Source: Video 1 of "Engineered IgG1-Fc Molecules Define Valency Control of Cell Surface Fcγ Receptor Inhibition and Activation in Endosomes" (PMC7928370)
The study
The authors expose human monocytic THP-1 cells to fluorescent Fc molecules carrying different numbers of Fc domains, and image where the molecules and the signalling kinase Syk are in living cells. Fcγ receptors bind the Fc part of IgG; Syk binding to phosphorylated receptor tails is a hallmark of receptor activation.

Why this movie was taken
It shows the large-multimer condition. Live undifferentiated THP-1 cells expressing Syk-mScarlet, on poly-L-lysine-coated glass, were given 100 µg/ml AF488-labelled uncontrolled multimer (UM, also called FcM; mostly 10-40 Fc domains, resembling immune complexes). Per the methods, imaging began after 5 min incubation, without washing, at 35-37°C on a spinning disk confocal. Left: UM. Middle: Syk-mScarlet. Right: overlay, UM green, Syk magenta; overlap looks white. 50 frames, stated as 0.292 s apart (about 14 s); no clock is printed and the exact time after addition is not given. Scale bar 5 µm.

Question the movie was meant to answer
Where are the multimer and Syk in the cell, and does either distribution change over time or in relation to the other?

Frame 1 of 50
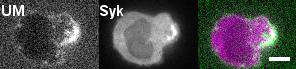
This THP-1 monocyte detects clustered IgG through Fcγ receptors, which in this line are known to be mainly FcγRI and FcγRII. When a multivalent ligand crosslinks the activating receptors, Src-family kinases phosphorylate their ITAM tyrosines, and Syk docks there through its paired SH2 domains, leaving the cytosol for the membrane. UM, with its 10-40 Fc domains, mimics an immune complex, so the movie asks whether Syk gathers where UM binds and whether either redistributes within seconds.

The cell is already polarised after at least 5 min of exposure. It has concentrated UM into a cap on a blunt protrusion on the side away from most of the nucleus, with only sparse, faint UM elsewhere on its surface. Unbound UM still fills the medium, and the cell body excludes it. Syk forms a bright, uneven crescent along the same cap, plus a patch slightly further in, and overlaps UM there, as expected if it is docked on engaged receptors, though phosphorylation itself is not reported. Much Syk remains diffuse in the cytoplasm, with less in the nucleus, so a large reserve is unrecruited. The inner patch could be a membrane fold or an early internalised compartment; one optical section cannot distinguish them. How the cap assembled was not captured.

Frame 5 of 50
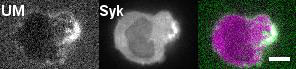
The cell begins to turn as it holds its signalling cap on the protrusion. Over roughly 1.2 s the cap shifts by about 0.4 µm, with the UM-poor shoulder of the protrusion leading, and the nucleus shifts the same way, so the whole cell is moving rather than the cap sliding over its surface. UM and Syk travel together, with no clear net gain of Syk at the rim or loss from the cytoplasm. The receptor clusters that retain Syk therefore probably persist over this time. In other ITAM systems bound Syk has a short half-life, reported as 1.6 s on FcεRI in cells and 0.5 s on an ITAM in vitro (PMC8892339), so a steady crescent could hide rapid exchange with the cytosolic pool, which this movie cannot measure.

The Syk patch continues into the crescent's lower end, forming a hook around a small Syk-poor area, with UM also extending inward there. That continuity modestly favours a folded membrane over a separate internal compartment, though blur could bridge two neighbouring structures. No patch detaches or travels inward, so internalisation is not seen here.

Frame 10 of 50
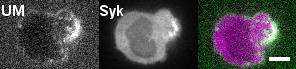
The cell keeps turning on the glass and carries its receptor-signalling cap along. By now the nucleus and the protrusion have rotated together by about 4-5°, and the cap has moved roughly 0.9 µm from where it started, without visibly enlarging or dispersing. The cause is not reported: contraction, release of an adhesion, or a push on a loosely attached cell could each turn it. UM and Syk remain together at the protrusion tip, and the cytoplasm still holds plenty of Syk. Single frames show the Syk crescent smoother or more beaded, but these differences come and go within the noise, while the hook itself is maintained.

Just inside the crescent, a small UM-containing pocket persists but has less Syk relative to UM than the rim. It could be a surface infolding holding ligand and excluding cytosol, or an endocytic compartment whose receptors have shed Syk. It moves with the rim rather than into the cell, so uptake is still not demonstrated.

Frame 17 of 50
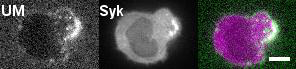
The cell's turn slows and pauses, at about 6° of rotation, and it sustains its Fcγ receptor cap throughout. The cap moves only another 0.3 µm, most of it in the first half of this interval. UM and Syk still coincide along the protrusion tip without measurable Syk recruitment, and the cytoplasmic Syk reserve looks undiminished apart from a slight fading shared by the whole cell, as expected from bleaching. Recruitment and release are therefore probably near balance.

Within the cap, UM reaches further outward while Syk lies toward the cytoplasm, the order expected for extracellular ligand and a kinase on receptor tails. A membrane is far too thin to produce this visible offset, so membrane folds, stacked UM or slight channel misalignment must contribute.

The UM-rich, Syk-poor pocket persists behind the rim and turns with it, so it is a real structure rather than flicker, but it does not travel inward. Small UM spots elsewhere in the protrusion also lack obvious Syk counterparts and keep their places within it. They could be endosomes whose receptors have lost Syk, or weakly signalling surface folds; neither is established here.

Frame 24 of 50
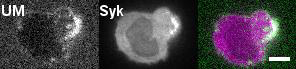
The cell resumes its turn, reaching about 10°, and carries its receptor cap another 0.5 µm with UM and Syk still together along the protrusion tip. The protrusion and nucleus rotate by the same amount, so the cap keeps its position on the cell. Neither Syk nor UM gathers visibly there from the cytoplasm, the medium or the rest of the surface, suggesting that most cap assembly preceded the recording.

The UM-rich, Syk-poor pocket, roughly 1-2 µm across, has now kept its distance behind the rim for several seconds. In other cells, motor-driven vesicles often move about 1 µm per second relative to the cytoplasm, so this structure is not in such transport. It is probably a surface infolding or a compartment held by cortical actin. UM there is brighter than in the medium, which favours receptor-bound ligand over trapped fluid alone. Syk inside the pocket lies slightly below the surrounding cytoplasm, although the lower Syk patch flanks it on one side, so local ligand and local Syk need not match.

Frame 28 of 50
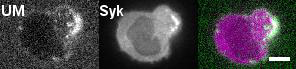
The cell turns fastest here: in about 1.2 s it swings the protrusion and its cap another 0.6 µm, to about 12-13° of rotation, and the nucleus rotates equally. The receptor-bound cap comes through this intact, with UM still alongside Syk and no net Syk recruitment. The Syk hook persists too: an upper band and a lower patch partly border a Syk-poor gap at the UM pocket. Its persistence while the cell moves suggests a lasting membrane architecture.

A fringe of dimmer Syk, just under 1 µm wide, extends beyond the bright band where UM is strong. Thin cytoplasm-filled ruffles, with ligand held between them, would explain both this fringe and the outward offset of UM, although out-of-focus light may contribute. A small Syk focus also persists on the shoulder of the protrusion, just inside a stretch of membrane that carries a UM spot. It is possibly a small receptor cluster, though the two do not coincide exactly. The pocket still does not move inward.

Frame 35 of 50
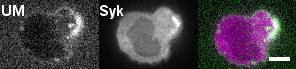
The cell reaches the end of its turn, at about 13-14° some 9 s into the recording, then starts to swing back, with Syk still concentrated along its ligand-bound cap and no net recruitment. The lower patch of the Syk hook has dimmed modestly, leaving most bright Syk in an angular band along the upper rim. UM on the lower rim has not fallen with it, so ligand has not left. The dimming comes at the turnaround, so a small tilt or fold shift through the optical section could explain it; but the steady UM gives that only partial support, and local Syk release remains possible.

The UM pocket has become more distinct, with UM between it and the rim now lower than earlier, though not down to the cytoplasmic level. It has not moved inward relative to the rim. Pinching off into an endosome is therefore possible but not shown; a narrow-necked infolding would look similar. A thin line of UM also traces the rest of the protrusion's edge with little Syk enrichment, suggesting that sparse ligand binding there recruits too little Syk to stand out from the cytosol.

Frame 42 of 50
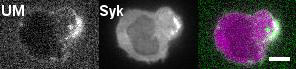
The cell swings back, undoing about half of its turn. Within 2 s the nucleus and protrusion return to about 6° and the cap retreats by roughly 0.4 µm, still carrying UM and Syk together, with no clear gain of Syk at the rim and no selective draw on the cytoplasmic pool. The lower Syk patch, dim around the turnaround, brightens again and restores the hook beside the UM pocket. Its recovery as the cell swings back fits a small tilt or fold moving through the optical section, though brief local Syk release and rebinding could look similar.

The UM pocket is now a compact spot about 1 µm wide, set apart from the rim by Syk-containing cytoplasm in which some UM signal remains. It keeps its place in the protrusion, so a tethered endosome and a narrow-necked infolding both remain possible.

Syk is also uneven along the rim: the upper cap holds more Syk relative to UM than the lower arm. Receptor engagement probably differs locally, or more of the lower UM lies in extracellular folds.

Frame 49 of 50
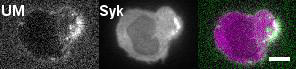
The cell has almost stopped turning and ends the recording with a stable signalling cap. Over this last 2 s its rotation stays at about 5-6°, the cap drifts by only about 0.1 µm, and UM and Syk stay together along the protrusion tip. UM looks grainier along the rim now, but this is within the frame-to-frame noise and does not show ligand clusters breaking up. The lower Syk patch keeps its strength; its narrower outline in this frame is also within the noise.

The UM pocket has held its position within the protrusion, to within about 0.1 µm, for the whole recording while the cell turned around it. Syk-containing cytoplasm mostly separates it from the rim, but UM signal in that gap never falls to the cytoplasmic level, so scission remains unproven.

Over about 14 s, then, the cell keeps Syk polarised to where it has concentrated ligand, even as it turns and partly swings back. This fits sustained receptor engagement, probably with balanced Syk binding and release. Cap assembly, Syk turnover and uptake all lie outside what this movie shows.

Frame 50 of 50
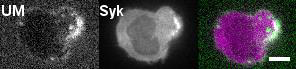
The cell's cap is effectively unchanged over this final 0.3 s: Syk stays docked along the ligand-bound rim, its cytoplasmic pool is not visibly drawn down, and the cell has not turned further. Both UM and Syk look smoother along the rim. So abrupt a change in both signals is more likely noise or video compression than clusters fusing or Syk unbinding.

The UM pocket remains compact and in place behind the rim. It became more distinct over the first 10 s or so and then stayed that way, with some UM signal always left between it and the rim, so scission is not shown. A tethered endosome and a narrow-necked infolding both remain possible as the recording ends.

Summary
This THP-1 monocyte senses clustered IgG-Fc through Fcγ receptors. In such cells, crosslinking is known to lead to phosphorylation of receptor-associated ITAMs, which dock cytosolic Syk. The cell had already gathered UM and Syk into one cap on a blunt protrusion when recording began (0 s), at least 5 min after UM addition. Most of the remaining Syk stayed diffuse in the cytoplasm, with less in the nucleus.

The cap persisted to 14.3 s without clear net Syk recruitment or loss. Both markers faded slowly, Syk by about 10% in nucleus and cytoplasm alike, as expected from bleaching. Rim Syk rose by only about 5% relative to cytoplasm, too little to call recruitment, although the brightest part of the rim is clipped in the display.

The main movement was of the whole cell. Nucleus, body and protrusion rotated together, almost as one rigid body, by about 13-14° by 9 s, then swung back to about 6° by 11.5 s and stayed there. The cap travelled about 2.4 µm and returned part of the way while keeping its place on the cell. The lower Syk patch dimmed slightly around the turnaround and recovered. A UM-rich pocket behind the rim became more distinct over the first 10 s, but scission was not shown. Balanced Syk binding and release is plausible but unmeasured.

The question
The movie answers partly. It answers location clearly for this cell: UM and Syk concentrate together along the protrusion's outer rim in frames 1, 10, 28, 42 and 50. The overlap is incomplete, because UM extends further outward, an inner UM pocket is relatively Syk-poor, and much Syk remains cytoplasmic. Over 14 s neither distribution changes progressively at the whole-cell scale. The cap moves because the cell turns (frames 1 to 33) and swings back (frames 33 to 40), and UM and Syk move together throughout. Local changes are small: the lower Syk patch dims and recovers (frames 31 to 42), and the UM pocket becomes more discrete (by frame 36). The movie cannot show how the cap formed, whether UM caused it, or what happens over minutes. One cell and one optical section limit generality.

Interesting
The UM pocket is a compact spot with little matching Syk: its Syk is about 7% below its surroundings. In the companion movie of PentX, described by the authors as internalised, Syk at the ligand spots is about 40% above its surroundings, so Syk need not leave ligand-bearing compartments. The pocket could be an endosome whose receptors shed Syk, or a narrow-necked infolding. I am confident that it persists, but not of its identity. A membrane dye, a cell-impermeant quencher of AF488 and z-stacks would distinguish these.

The cap, the pocket and small UM spots keep their places in the protrusion as the cell turns and swings back. They may be tethered to cortical actin, or simply carried along by a cell that moves as one piece. Contraction, adhesion release or a push on a loosely attached cell could drive the turn. I am confident of the shared rotation and unsure of the cause. Labelled actin, actin or myosin inhibitors, fixed beads on the glass and imaging from before UM addition would test this and show whether the protrusion precedes the cap.

Sparse UM along other edges lacks obvious Syk enrichment. Syk recruitment may need a threshold of local receptor clustering, or cytosolic Syk may mask weak recruitment. My confidence is low to moderate. TIRF imaging of single UM particles with a tandem-SH2 or phospho-ITAM reporter, compared across defined Fc valencies, would test it.

